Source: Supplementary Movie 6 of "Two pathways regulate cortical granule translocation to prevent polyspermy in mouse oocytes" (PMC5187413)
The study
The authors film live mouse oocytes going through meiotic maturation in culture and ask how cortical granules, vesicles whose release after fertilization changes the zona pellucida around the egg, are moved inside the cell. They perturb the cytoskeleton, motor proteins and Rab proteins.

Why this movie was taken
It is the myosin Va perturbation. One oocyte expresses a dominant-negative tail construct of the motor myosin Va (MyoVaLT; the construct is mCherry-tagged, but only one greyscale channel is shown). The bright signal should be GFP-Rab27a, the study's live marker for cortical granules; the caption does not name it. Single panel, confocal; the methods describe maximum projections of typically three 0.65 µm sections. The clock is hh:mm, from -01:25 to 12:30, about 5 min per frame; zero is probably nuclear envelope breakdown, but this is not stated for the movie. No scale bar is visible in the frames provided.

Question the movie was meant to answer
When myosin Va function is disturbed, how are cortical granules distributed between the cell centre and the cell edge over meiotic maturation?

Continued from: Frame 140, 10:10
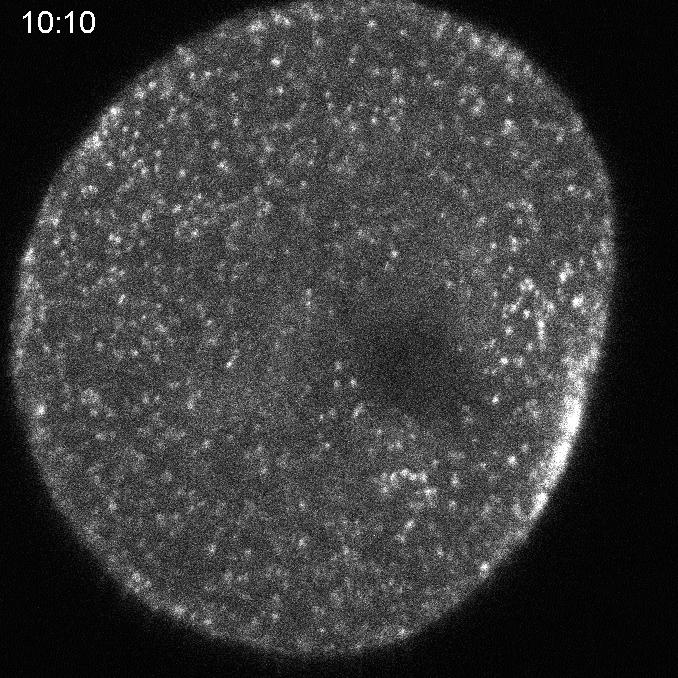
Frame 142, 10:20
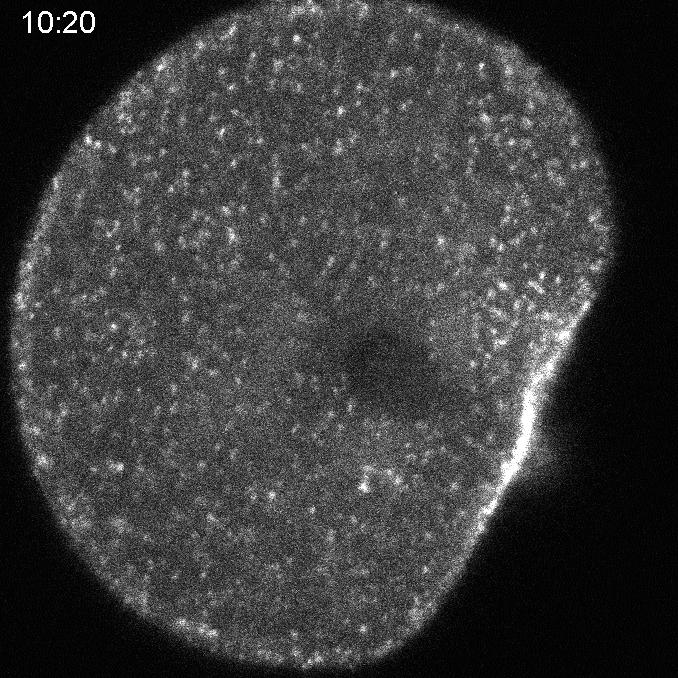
The oocyte is probably extruding its first polar body just outside the imaged plane. Its cortex facing the granule-free zone keeps drawing inward, from flattened to nearly straight at 10:15 and slightly concave by 10:20, while the cortex on one side bulges into a shoulder. At 10:20 a faint, blurred signal appears just outside the indentation. Because it carries reporter, it fits out-of-focus cytoplasm from a small protrusion, making contraction at anaphase I likelier than outside pressure. A complete furrow, chromosomes and a separate polar body are still not visible.

GFP-Rab27a stays concentrated in a thin band that now lengthens along the indented cortex. The band probably reflects granules crowded by actomyosin contraction, with edge-on or doubled membrane perhaps adding brightness. The granule-free zone moves inward less than the cortex does, so the gap between them narrows; if it holds the spindle, only part lies in this section. Elsewhere granules remain dispersed, with no central gathering, so this local enrichment does not show restored transport.

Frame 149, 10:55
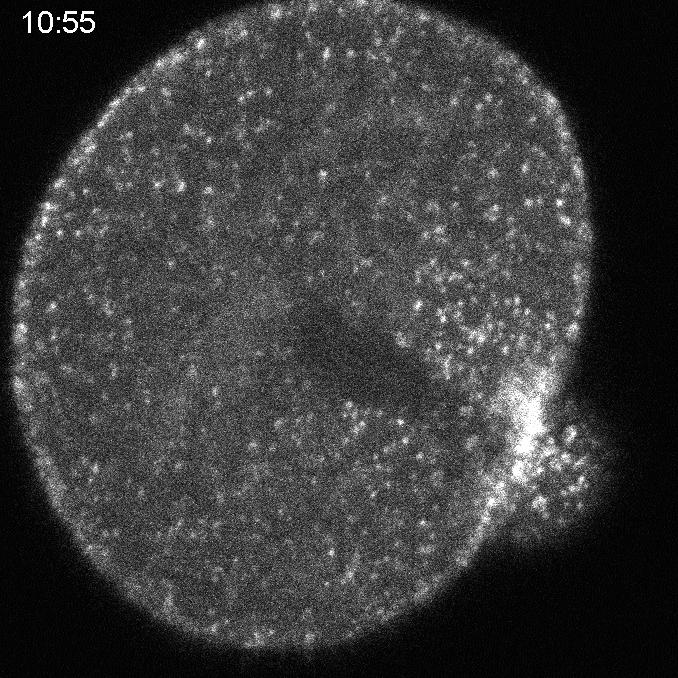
The oocyte is now visibly extruding a small body, almost certainly the first polar body. The faint haze outside the indented cortex at 10:20 grows steadily, and from 10:45 it resolves into a lobe packed with GFP-Rab27a puncta. This strongly favours meiotic division over outside pressure, although no chromosomes are seen and separation cannot be confirmed. The lobe may partly have moved into the section.

As it emerges, the main cell rounds up again and its shoulder subsides. The intense band shortens, thickens and by 10:55 becomes a diffuse patch at the lobe's base, as expected if the actomyosin ring gathers granule-bearing cortex into a neck; overlapping membranes could add brightness. The granule-free zone lengthens into a wedge aimed at that neck, as a late meiosis I spindle might.

Granules therefore enter the polar body, probably carried with cortex and cytoplasm instead of being transported selectively. Many also crowd beside the wedge, while elsewhere they remain at the rim and scattered inside, without central gathering.

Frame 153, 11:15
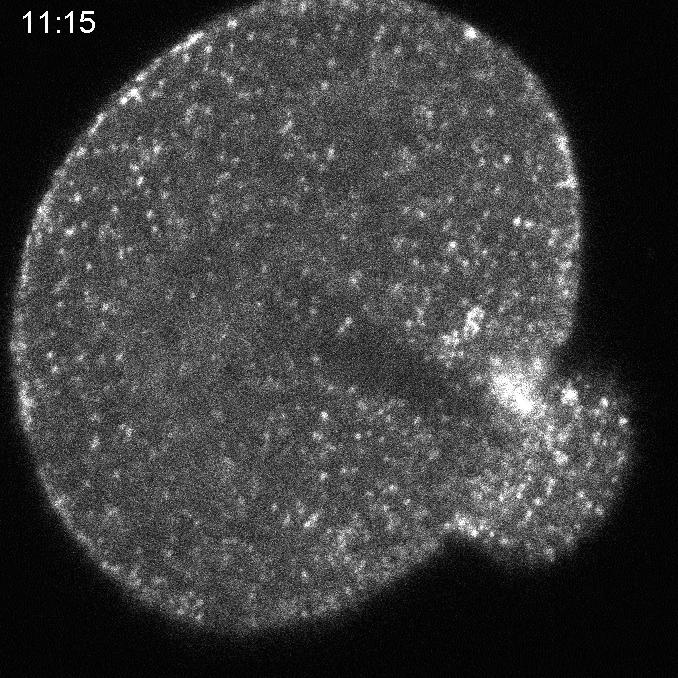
The oocyte enlarges its polar body, but the two are not yet separated. The lobe bulges further out and gains a notch on each side where its surface meets the oocyte. Its base spans about a third of the cell's diameter, so the division ring has not pinched it off. The GFP-Rab27a boundary across the base breaks up from 11:00 onward; by 11:15 one side of the neck is open, with granule-bearing cytoplasm continuous through it. The section may also now cut the neck more centrally.

The intense patch shrinks toward the other side of the neck, so my picture of a ring gathering cortex evenly was too simple; folded membrane may account for much of it. The granule-free wedge still points to the neck but is fainter, as a late spindle might be.

Puncta begin to line the lobe's edge, so some granules probably arrived with its cortex. A granule clump appears between wedge and neck by 11:10. Elsewhere the oocyte's granules remain at the rim and dispersed inside, without central gathering.

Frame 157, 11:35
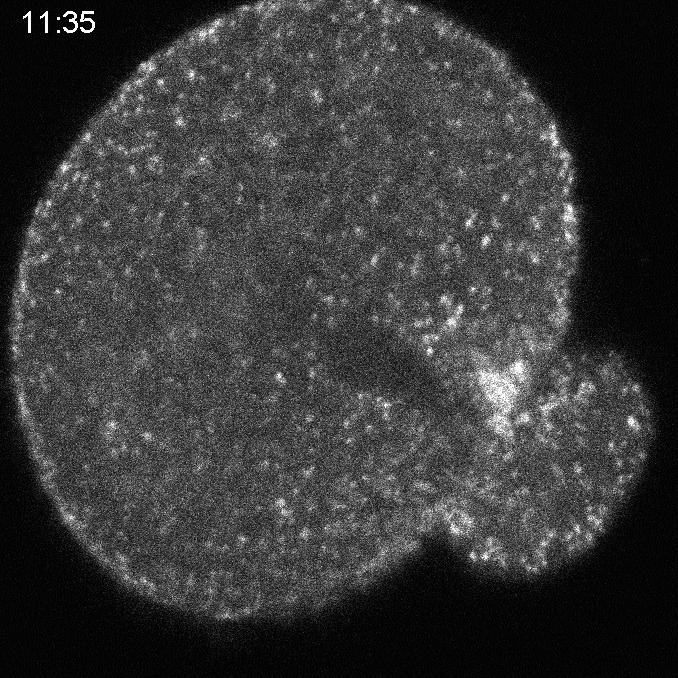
The polar body keeps growing but remains broadly joined to the oocyte. Its granules now lie mainly along its cortex: at 11:15 GFP-Rab27a puncta are scattered across the lobe, and by 11:30 to 11:35 they line its outer edge around a sparser interior. The lobe has probably moved further into the section, so the "packed" lobe I described at 10:55 may partly have been a grazing view of its granule-bearing surface. This strengthens the idea that granules enter with the cortex, though some could also have moved outward within the lobe.

On one side of the neck, a row of puncta runs inward from the notch to the bright patch, probably following membrane folded into the cleft. The other side stays open, with a granule cluster at its notch, so ingression appears uneven in this plane. The granule-free wedge is darker again, so its earlier fading was not lasting. In the oocyte, granules remain at the rim and dispersed inside, with a sparse centre, so cortical hold persists despite the myosin Va tail.

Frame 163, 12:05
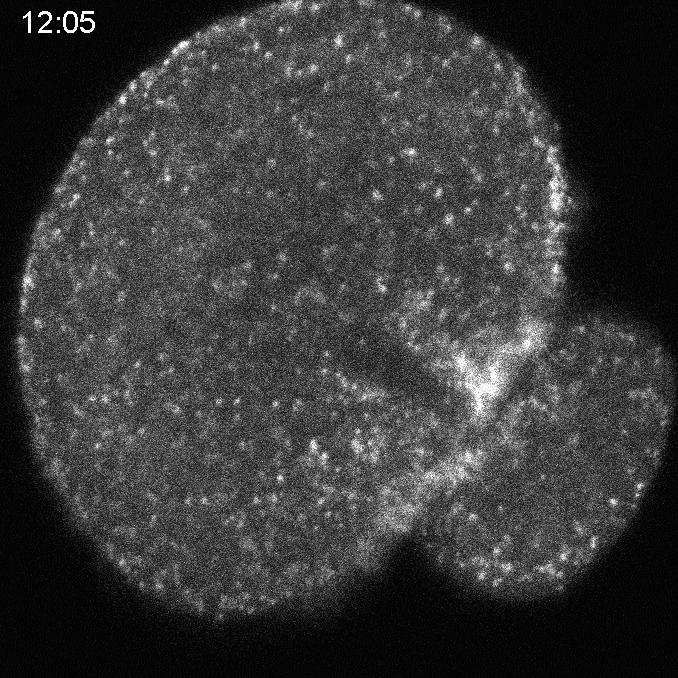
The oocyte is probably closing the division cleft now, with the lagging side catching up. From 11:50 a band of GFP-Rab27a signal extends inward from the previously open notch, and by 12:05 it nearly meets the bright patch opposite, leaving a narrow gap where the granule-free wedge points. A ring tightening around a late spindle would give this geometry; the uneven ingression noted at 11:35 was mostly a difference in timing. Complete separation is not shown.

The polar body keeps enlarging to nearly half the oocyte's diameter in this section. That is large for a first polar body and could reflect inadequate spindle positioning, though one cell cannot tie it to the myosin Va tail. Beside the brighter arm, a thin dark gap with puncta on its polar body side suggests two cortices pressed together.

The polar body's granules line its outer edge around a sparse interior. In the oocyte, granules remain at the rim, dispersed inside and crowded near the cleft, without central gathering.

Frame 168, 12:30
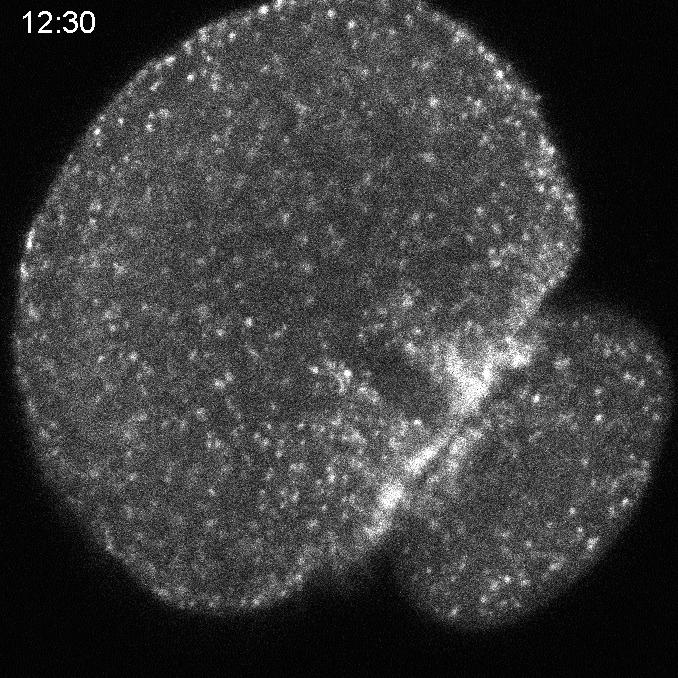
The oocyte now appears to close the division cleft across this plane. At 12:10 to 12:20 GFP-Rab27a fills the lagging arm of the cleft; by 12:25 it resolves into two parallel granule-bearing layers with a thin dark gap between them, and by 12:30 these run up to the bright patch. They are probably the apposed cortices of oocyte and polar body. The granule-free wedge still ends there, so a midbody could remain; complete abscission is not shown.

The oocyte cortex beside the cleft probably blebs under cytokinetic contraction. A small bulge swells outside the rim from 12:10 to 12:20 and gains puncta, then merges into a smooth shoulder by 12:30 as the old rim line beneath it disappears.

By the end, granules occupy a thin, uneven rim and lie scattered inside, without central gathering. Failed outward delivery alone explains the interior granules poorly: few lay inside before the spread began, and between 01:05 and 03:05 the rim lost about half its signal as the layer beneath gained. Detachment remains an inference, since no granule could be followed. The study's control oocyte also has scattered interior puncta after polar body extrusion, so this final distribution alone does not report the tail's effect.

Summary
Cortical granules must be held beneath the oocyte's membrane for release after fertilization. Myosin Va, probably recruited through Rab27a, could carry them there along actin or anchor them; its tail construct should block both. At -01:25 the oocyte has a clustered cortical GFP-Rab27a rim and a nearly empty interior. The presumed nucleolus disappears by 00:00, consistent with nuclear envelope breakdown, without abrupt granule redistribution, and the rim roughly doubles in signal by 01:05. From about 01:30 puncta appear beneath a weakening rim; by 03:00 the rim has lost about half its signal and granules form a subcortical band, and by 06:50 to 10:05 they are scattered through much of the cell. A granule-poor zone, probably containing the spindle, appears from about 04:00; its presumed chromosomes approach the cortex until 05:05 and then stall about a fifth of the cell's diameter away. At 10:10 the cortex facing it flattens, probably by actomyosin contraction, and granule signal concentrates there. A polar body is visible by 10:55, and the cleft appears closed in this plane by 12:30. Granules end in both cells, along their cortices and scattered inside, while the oocyte also has many near the cleft.

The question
With myosin Va disturbed, granules become dispersed: the edge layer's share of punctate signal falls from about two-thirds at 01:05 to under a third at 03:05 and a fifth at 06:50, and none gather into a central mass. The study's control oocyte (Supplementary Movie 1) does the reverse: its edge share rises from a third at -01:10 to about 70% at 03:00 and is still over half at 08:05. Dispersal over these hours is therefore not what the control does, and the loss of an existing rim points to failed retention more than failed delivery. Total punctate signal changes little from 01:35 to 10:05, which argues against new labelling as the main source of interior puncta. By 12:30 the comparison no longer separates them, since the control also has interior puncta after polar body extrusion. The movie answers the question only partly: it is one thin section of one oocyte, already unusually cortical at the start, no granule is tracked, and the tail's effect on myosin Va is not measured here. Remaining cortical granules may reflect incomplete inhibition or another route.

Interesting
By 12:30 the polar body's long axis is over half the oocyte's diameter in this section; the control's, at 12:25, is about a fifth. The spindle may have been too far from the cortex at anaphase; other mouse oocytes whose spindles fail to migrate extrude large polar bodies (PMC11095938). I am confident it is large here, but not that myosin Va is responsible. Volume measurements with DNA and tubulin labels, with and without the tail, would test this.

The cortex facing the granule-poor zone thins to less than half the average around 05:30 to 06:00 but never clears, and by 08:20 is about three times brighter than average. In the control, the cortex beside the spindle does clear. Clearing may require a close spindle, or granules may be captured there. My confidence in either cause is low because the spindle is unlabelled. Mapping granules against chromosome distance in three dimensions would help.

Granule signal becomes intense at the contracting cortex from 10:10, then along the cleft. The control shows a similar bright band as it divides, so this is probably ordinary crowding of attached granules by contraction, with folded membrane adding brightness. The control's polar body carries few granules, whereas this one carries many, as expected if it formed from uncleared cortex. A membrane marker and photoactivated granules would separate gathering, overlap and new delivery.

